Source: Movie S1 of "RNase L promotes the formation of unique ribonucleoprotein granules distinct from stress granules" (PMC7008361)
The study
The authors transfect human cells with poly(I·C), a double-stranded RNA mimic, and examine the cytoplasmic granules that form and how they depend on the antiviral ribonuclease RNase L.

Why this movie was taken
To follow G3BP1 granules and P-bodies together in living cells. The cells are most likely U-2 OS stably expressing GFP-G3BP1 (marker of stress granules and of small RNase L-dependent bodies) and mRFP-DCP1 (P-body marker), after poly(I·C). RNase L status is not stated for this file. By the fluorophore names green would be G3BP1 and red DCP1, but the display colours are not stated and may be swapped. Live imaging was by spinning-disk confocal. The printed clock runs from 0 to 1890 s, about 30 s per frame over 64 frames; time since transfection is not given. No scale bar.

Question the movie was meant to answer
How do the green and red granules behave relative to one another over time?

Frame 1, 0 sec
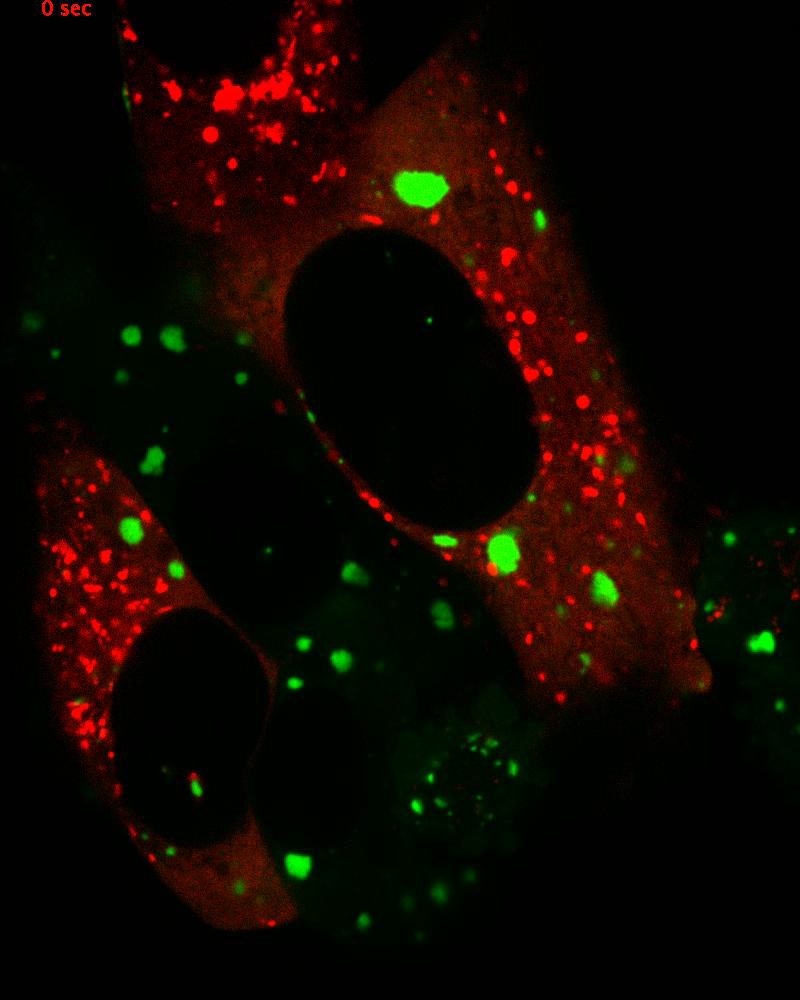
These human cells contain two kinds of membraneless RNA-protein granule. P-bodies concentrate DCP1 and other mRNA decay factors. G3BP1, an RNA-binding protein, nucleates stress granules when translation stalls and untranslated mRNA accumulates. In other work, poly(I·C) activates PKR, which blocks translation initiation, and OAS sensors, whose 2-5A activates RNase L. Active RNase L degrades most cytoplasmic mRNA, and the large, irregular stress granules are then replaced by G3BP1 bodies that are always small and spherical (PMC11234502). The movie tests whether G3BP1 granules and P-bodies stay separate, dock or mix.

The response is already under way, since granules are present at time zero. The large central cell holds a few large, irregular bodies, and many small, round granules within a diffuse pool of their own protein. The large bodies are probably G3BP1 stress granules and the small ones DCP1 P-bodies, and I name them so from here on. The large-body protein is also nearly absent from the nucleoplasm, whereas G3BP1 enters nuclei when RNase L acts (PMC9651596), so RNase L is probably missing or inactive here. The two types are mostly separate, with some contacts, as beside the stress granule at the lower edge of the central nucleus. Cells differ: the upper neighbour has coarser, clustered P-bodies, and several neighbours show almost only stress granules, probably from uneven reporter expression.

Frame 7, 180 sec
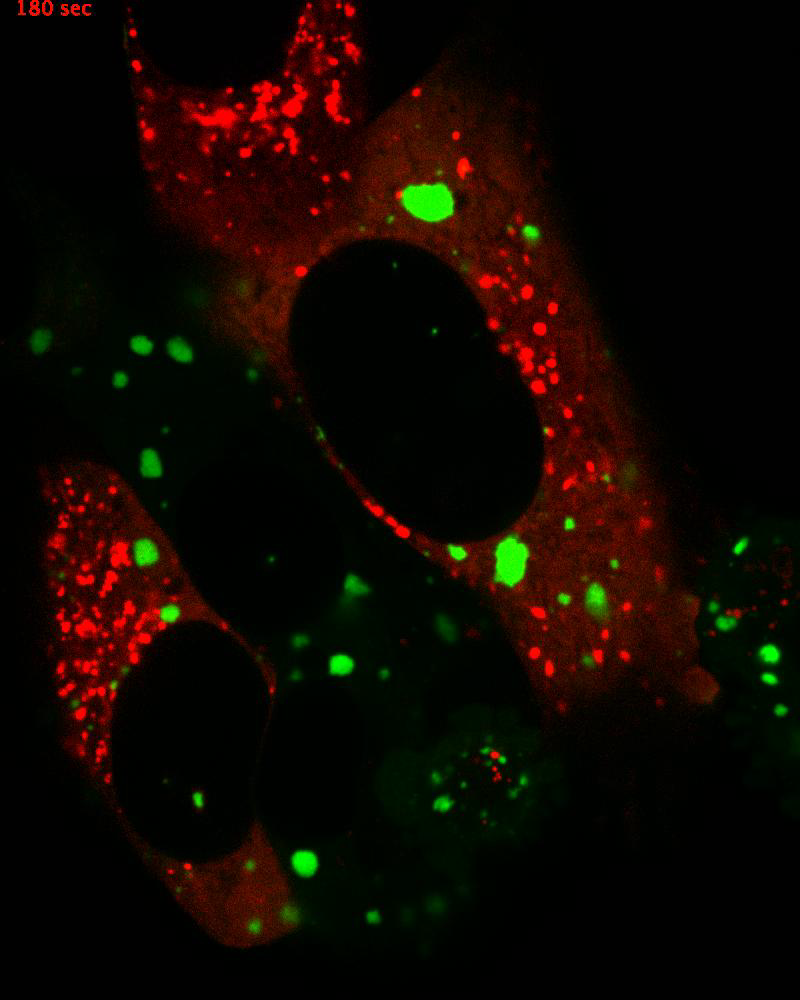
The two granule populations keep exchanging neighbours without mixing. In the central cell, P-bodies change position and local grouping between successive 30 s samples, while the stress granule above the nucleus keeps much the same projected area and neighbourhood, consistent with greater drag or tethering. One P-body touches that stress granule at 180 s, and another settles on the upper nuclear shoulder and stays there from about 30 s. P-bodies crowd the stress granule below the nucleus most closely: they overlap its edge at 120 s, line its flanks at 150 s and have left by 180 s. That granule becomes taller and more irregular, possibly through remodelling or rotation through the optical section. Contacts therefore look like docking or chance encounters; no fusion between the two types is evident. Fast motion probably combines diffusion, cytoplasmic stirring and microtubule transport.

The central cytoplasm holds only a dim pool of the stress-granule protein, as expected if much of the G3BP1 has condensed.

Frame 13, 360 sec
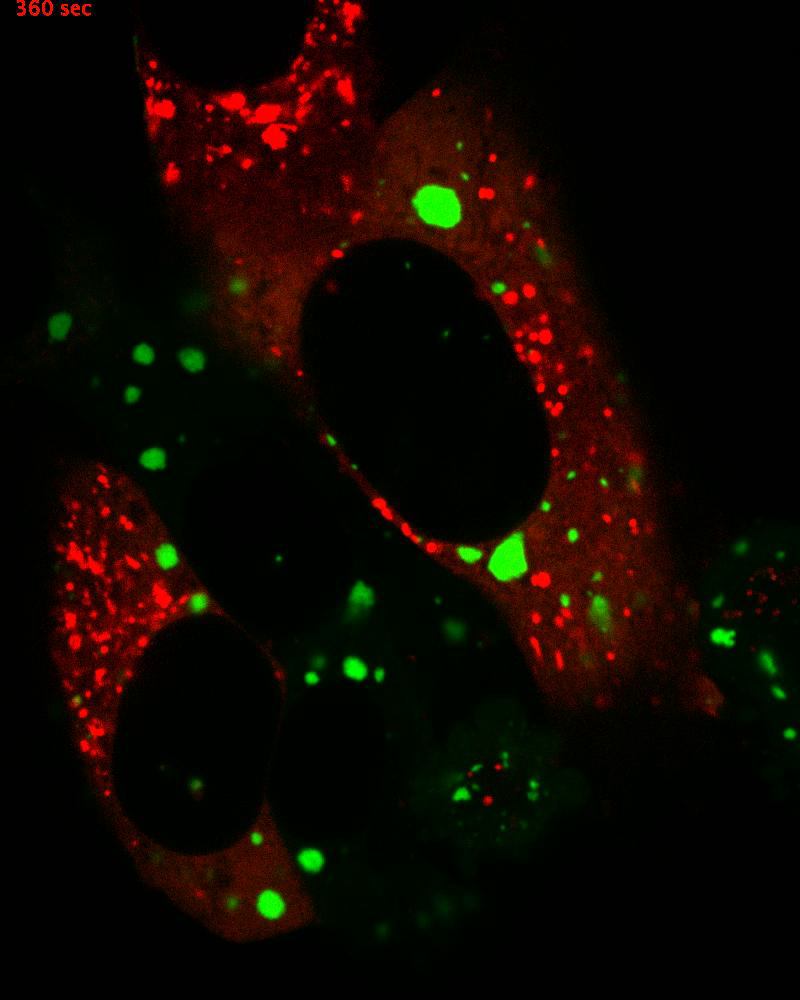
The two granule types remain immiscible while the stress granules slowly reshape. In the central cell, the stress granule above the nucleus changes from a broad, angular form to a rounder one by about 270 s and stays so, its length-to-width ratio falling from 1.4 to about 1.2. This fits surface-tension-driven relaxation of a liquid-like condensate, although rotation through the thin optical section could look similar. In the faint cell to the left, a lobed stress granule also becomes compact by 360 s. The one below the central nucleus instead becomes wedge-shaped, so rounding is not universal.

Contacts between the types are often brief: the P-body touching the upper stress granule at 180 s has left by 210 s. A medium stress granule on the right nuclear flank, followed from about 210 s, has P-bodies crowded against it at 360 s, with both markers still distinct. The P-body on the nuclear shoulder proves mobile and slides along the rim. In the upper neighbour, P-bodies gather into coarser clumps, probably by clustering or partial coalescence. The bright body at the lower-left cell's pole at 300 s probably moved into focus.

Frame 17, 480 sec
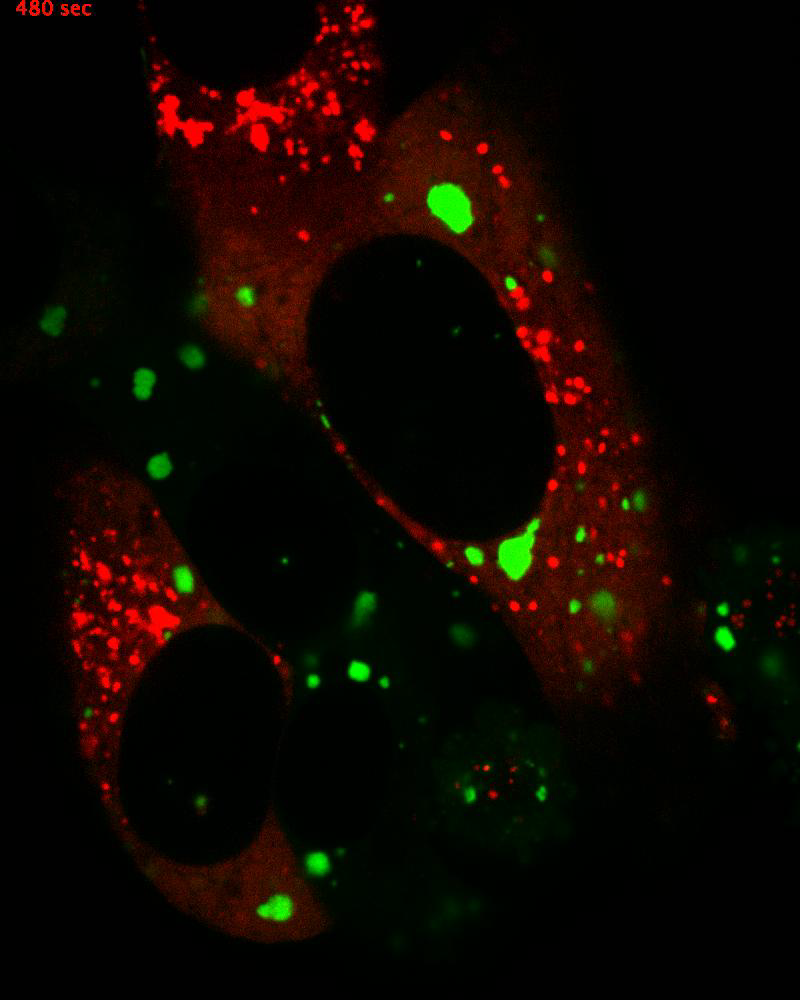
Granules stick to their own kind while the two types dock without blending. In the cell left of the central nucleus, two separate stress granules touch by 390 s and remain a waisted doublet at 480 s. At the lower-left cell's pole, a small body joins a larger one by 390 s, leaving a lobed outline. Neither pair rounds up within 90 s of contact, so these condensates may be viscous or gel-like, or merely adhering. The stress granule below the central nucleus gains a beaded extension along the nuclear rim, as small bodies of its own type line up beside it and then attach. The one above the nucleus stretches obliquely again from 390 s with no visible addition, so cytoplasmic forces or rotation probably work against rounding.

P-bodies also gather into irregular clumps in the upper neighbour, and beside the lower-left nucleus. On the central cell's right nuclear flank, they stay against the medium stress granule from 420 to 480 s with both markers distinct, consistent with surface docking or confinement. Contacts between the types therefore need not be brief.

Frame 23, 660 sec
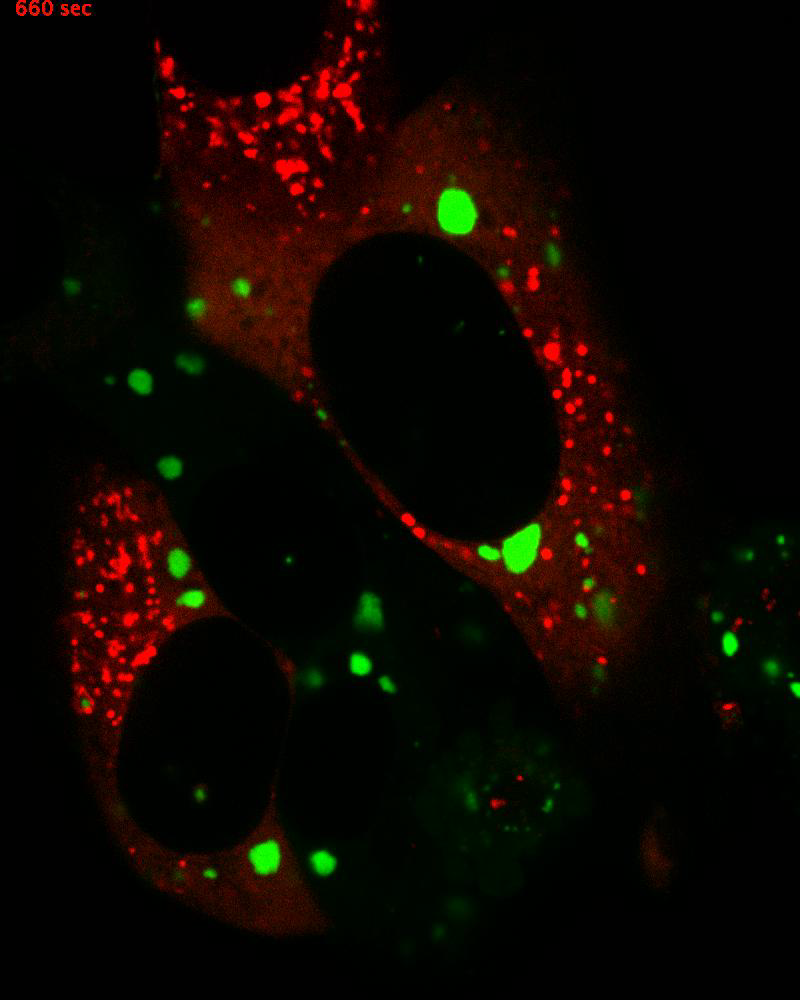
The stress granules now complete mergers that looked stalled earlier, behaving more like viscous liquids than solids. The one below the central nucleus draws in its beaded extension by about 570 s and is a smooth wedge at 660 s, when a satellite of its own type just reaches it. At the lower-left cell's pole, the lobed stress granule becomes compact by about 540 s, takes on a second bud at 570-630 s and is compact again by 660 s. The waisted doublet left of the central nucleus ends as a single rounded profile by 630 s. Rotation could mimic one such change, but several together favour coalescence with surface-tension-driven relaxation over minutes, as expected of stress granules growing by fusion.

P-body clumps do the opposite. In the upper neighbour, they loosen into finer granules, some briefly aligned in strands at 630 s, probably by microtubule-based pulling. Their clustering therefore looks largely adhesive and reversible.

Mixing between the types remains absent: at the right nuclear shoulder, the markers overlap at 630 s but are separate at 660 s, fitting transient docking or stacking in depth.

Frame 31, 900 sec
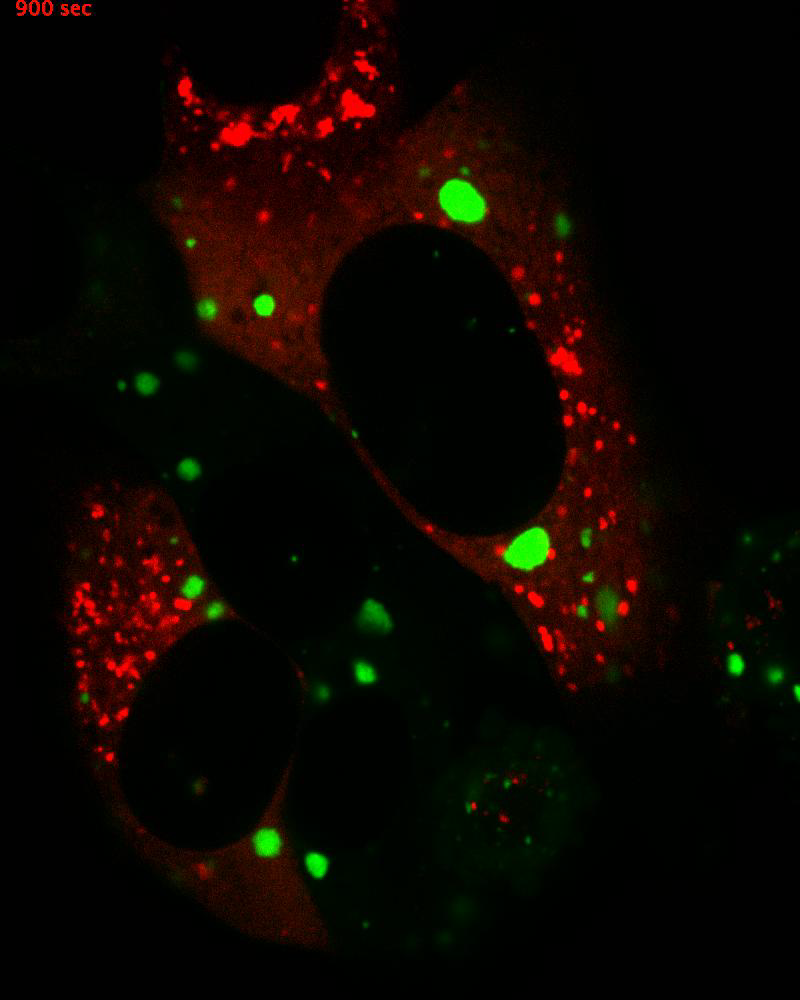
The stress granules keep fusing with their own kind, and now fast enough to catch the steps. Below the central nucleus, the large one has joined its small satellite by about 690 s, carries it as a lobe at 750 s, and is a smooth oval by 900 s. The one above the nucleus gains a small bud at 810 s that is gone by 870 s, leaving a smooth outline, probably absorbed. In the faint cell beside the lower-left one, a small stress granule touches a larger one at 690 s, shares its outline by 720 s and is smoothed in over the next few minutes. Small additions thus relax within about one to four minutes, as expected of a viscous liquid reducing its surface area.

P-bodies gather again in the upper neighbour, into irregular clumps along the nuclear rim, and a ragged cluster persists on the central cell's right nuclear flank. These do not round up, so adhesion or crowding, perhaps with microtubule transport toward the nucleus, explains them better than fusion. P-bodies flank the lower stress granule at 900 s without blending, so the two types remain immiscible.

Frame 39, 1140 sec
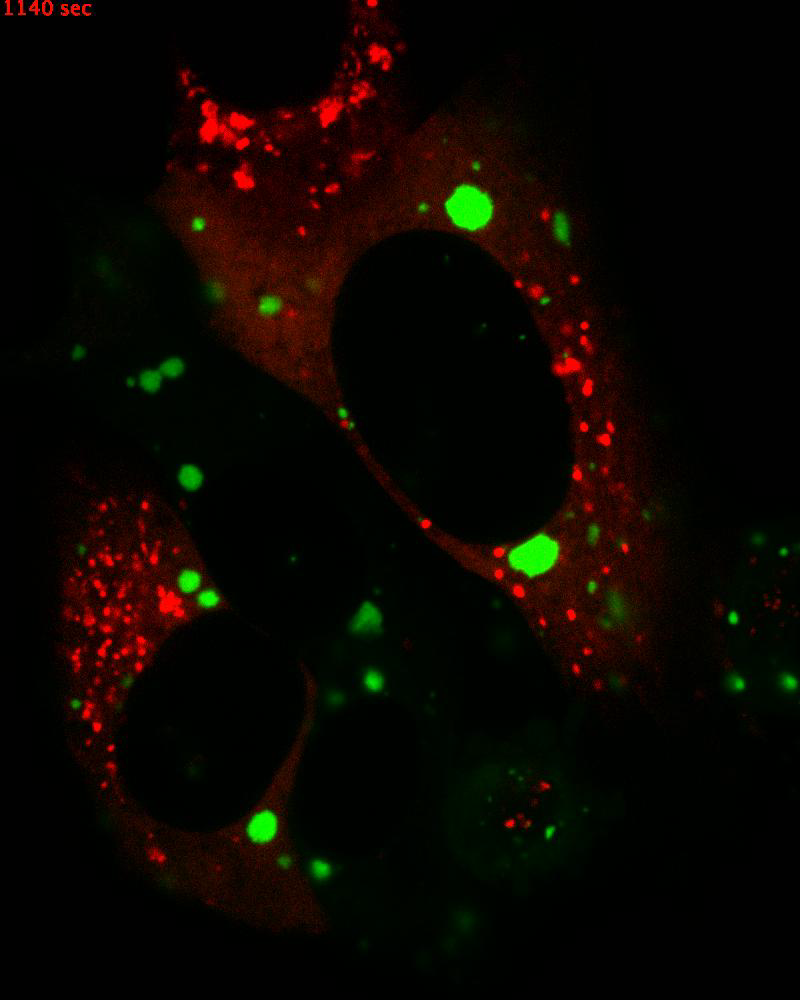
The stress granules still fuse and round, but contact alone does not guarantee fusion. Above the central nucleus, one carries a small lobe at 990 s that is a faint cap by 1050 s and gone by 1080 s, leaving a nearly round profile. This repeats the earlier minutes-scale absorption, although a lobe leaving the focal plane could look similar. In contrast, two neighbouring stress granules above the lower-left nucleus stay distinct throughout, and a pair in the cell to the left meets by 1140 s without merging. A slow-draining film, separation in depth or an ageing surface could delay them. The stress granule below the central nucleus stretches along it until 1080 s and shortens again by 1140 s, probably under cytoplasmic forces.

P-body clumps keep reorganising: in the upper neighbour they spread at 990 s, then regroup partly away from the nuclear rim, while the central cell's right-flank cluster thins. P-body signal overlies the upper stress granule's centre and lower rim at 930 s; a P-body sits on its opposite edge at 960 s and just beyond the lobe at 990 s, and the area is clear by 1020 s. Another rests on a medium stress granule left of the nucleus at 1110 s and is off it by 1140 s. Docking or stacking in depth thus still ends without mixing.

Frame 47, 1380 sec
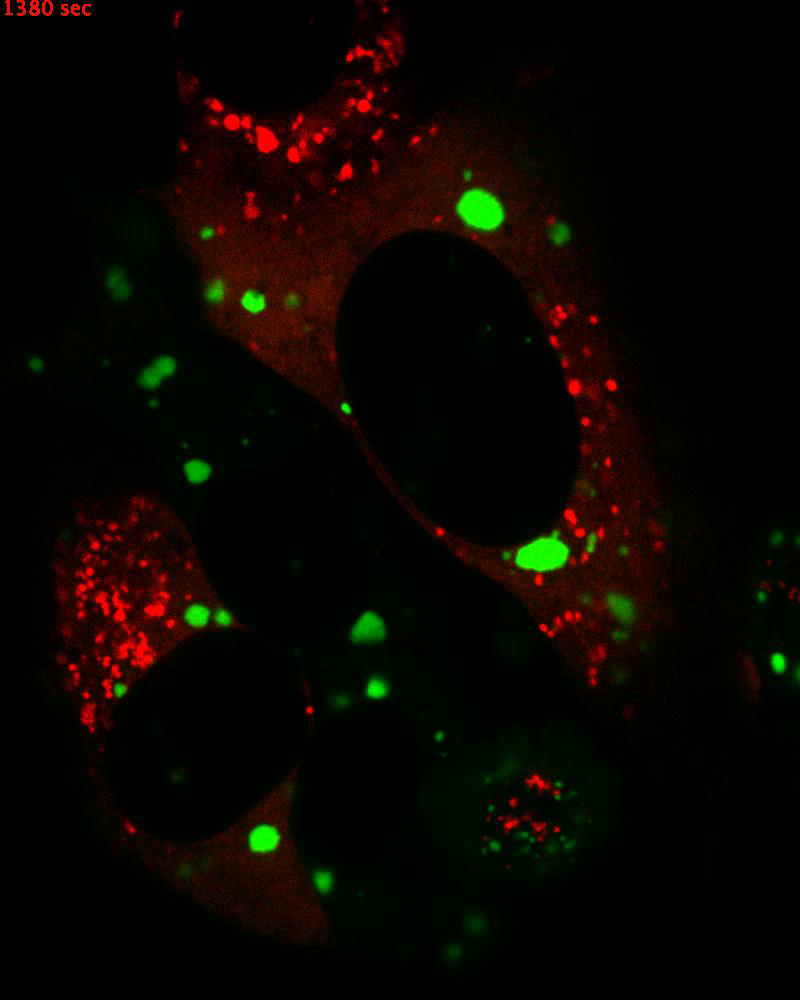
The stress granules keep feeding on smaller bodies of their own type. Above the central nucleus, a satellite closes in, touches the large stress granule by about 1290 s and is no longer separate by 1320 s. It leaves a pointed outline that smooths to an oval by 1380 s, as expected of viscous coalescence. A second satellite just above stays apart, so proximity alone is not enough. The touching pair in the cell to the left is still two-lobed after four minutes, suggesting slow fusion or overlap in depth. A medium stress granule left of the central nucleus shows a dim interior from about 1260 s, and a notch by 1380 s. It might hold a pocket of dilute phase or have wrapped around something excluded.

P-body spots overlie the stress granule below the nucleus from 1230 to 1290 s, changing place each time and gone by 1320 s, which fits P-bodies passing over or under it better than mixing. P-bodies also visit a tiny stress granule at the nucleus's narrow left margin and leave. The right-flank cluster disperses, while the upper neighbour's clumps link into a chain at 1230 s and then break up, some ending as rounded granules, so coalescence may accompany adhesion. In the lobed cell at lower right, P-bodies build into a growing central cluster partly ringed by stress granules.

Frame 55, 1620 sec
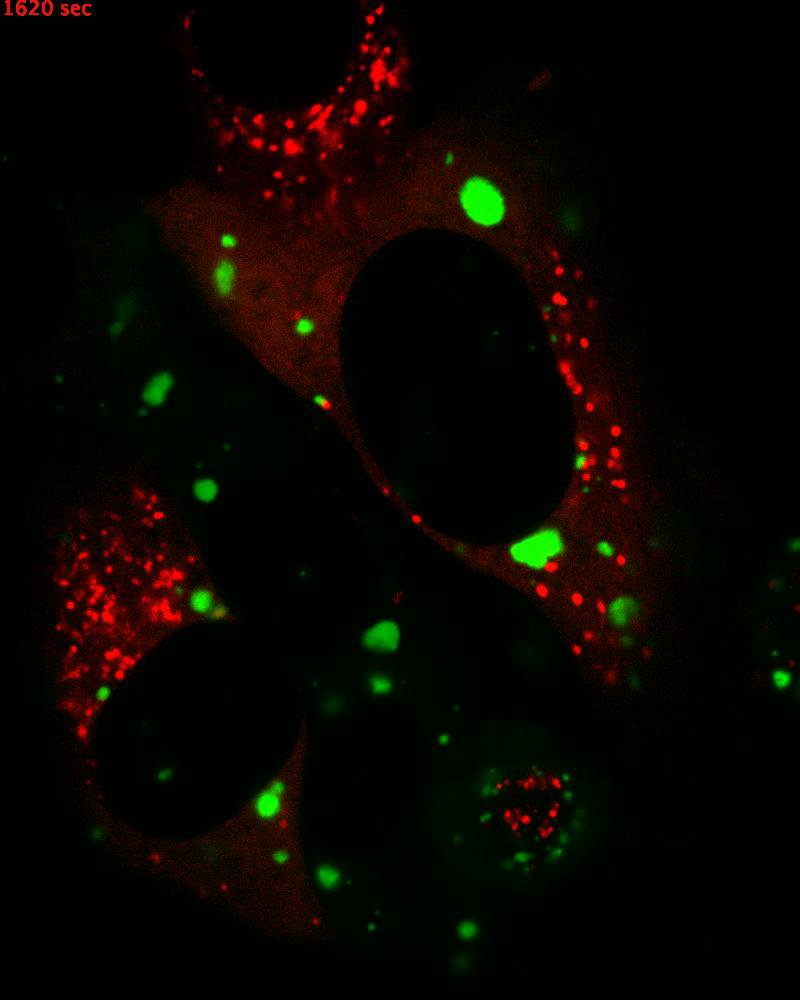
The stress granules continue to coalesce, and a fusion between two similar-sized partners can now be followed. Left of the central nucleus, two medium stress granules approach, touch by 1470 s, form a waisted doublet at 1500-1530 s and share one elongated outline by 1620 s. The dim final profile means that tilting through the focal plane could exaggerate the merger. Below the nucleus, the large stress granule gains a lobe with a sharp notch by 1500 s; the notch is shallower by 1590 s, yet the outline is still uneven at 1620 s, so confinement or cytoplasmic forces probably compete with surface tension. The pair in the cell to the left now looks like one short rod, consistent with slow fusion. The satellite above the upper stress granule still stays apart.

Between the types, the tiny stress granule at the nuclear margin ends side by side with a P-body, overlapping only at their interface. This again fits docking without mixing. In the lobed cell, the central P-body cluster grows further and stress granules now ring much of it. The notch in the medium stress granule left of the nucleus was transient, gone by 1470 s, so it is weak evidence for a lasting internal pocket.

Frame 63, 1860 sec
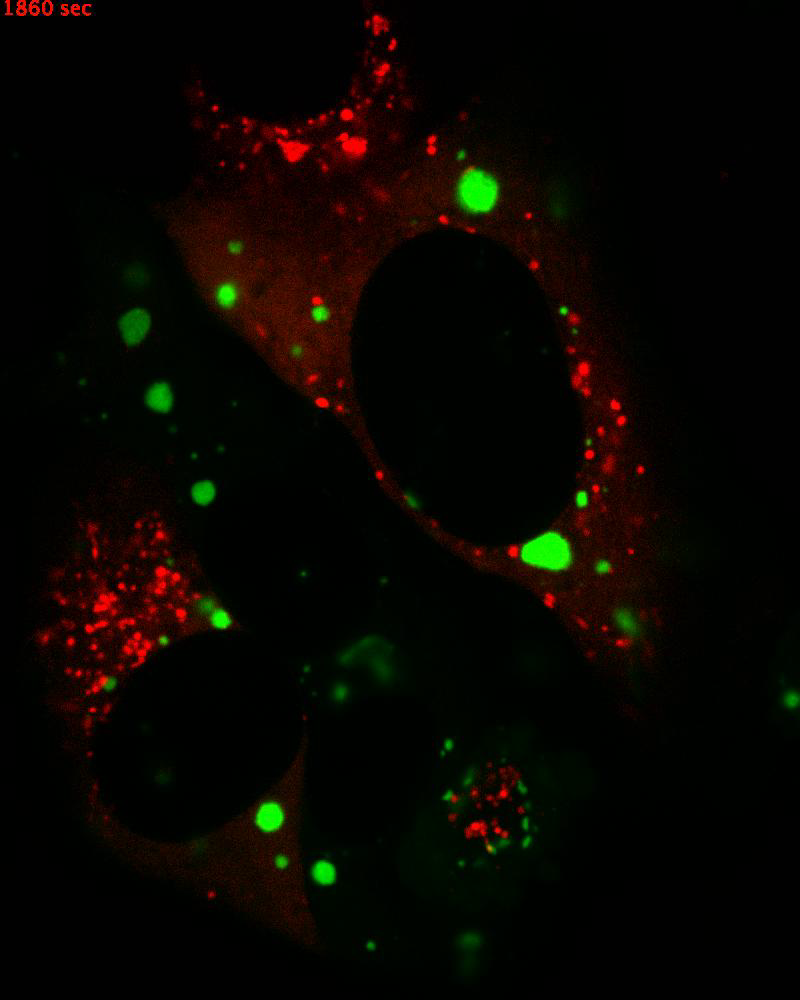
The stress granules finish several fusions and relax toward rounder shapes. In the lower-left cell, one absorbs its bud by 1650 s and is round at 1710 s, then briefly oval before rounding again by 1860 s. The elongated pair left of the central nucleus ends as one round profile, strengthening the case for fusion despite focus changes, and the short rod in the cell to the left is compact by 1740 s. The stress granule below the nucleus smooths by about 1770 s but keeps its tapered form, consistent with confinement. Two others above the lower-left nucleus lie against each other from about 1650 to 1800 s without fusing. In the faint cell beside it, a stress granule becomes a dim, curved shape by 1800 s, perhaps deforming, dissolving or tilting out of focus.

Docking between the types varies in duration. The pair at the nuclear margin separates by 1650 s. From then on, a P-body stays at the tapered end of the stress granule below the nucleus, touching it or lying just off it in every sample to 1860 s, with both markers distinct. Another side-by-side contact appears left of the nucleus at 1860 s. P-bodies in the upper neighbour loosen at 1830 s, then form angular clumps, again suggesting adhesion.

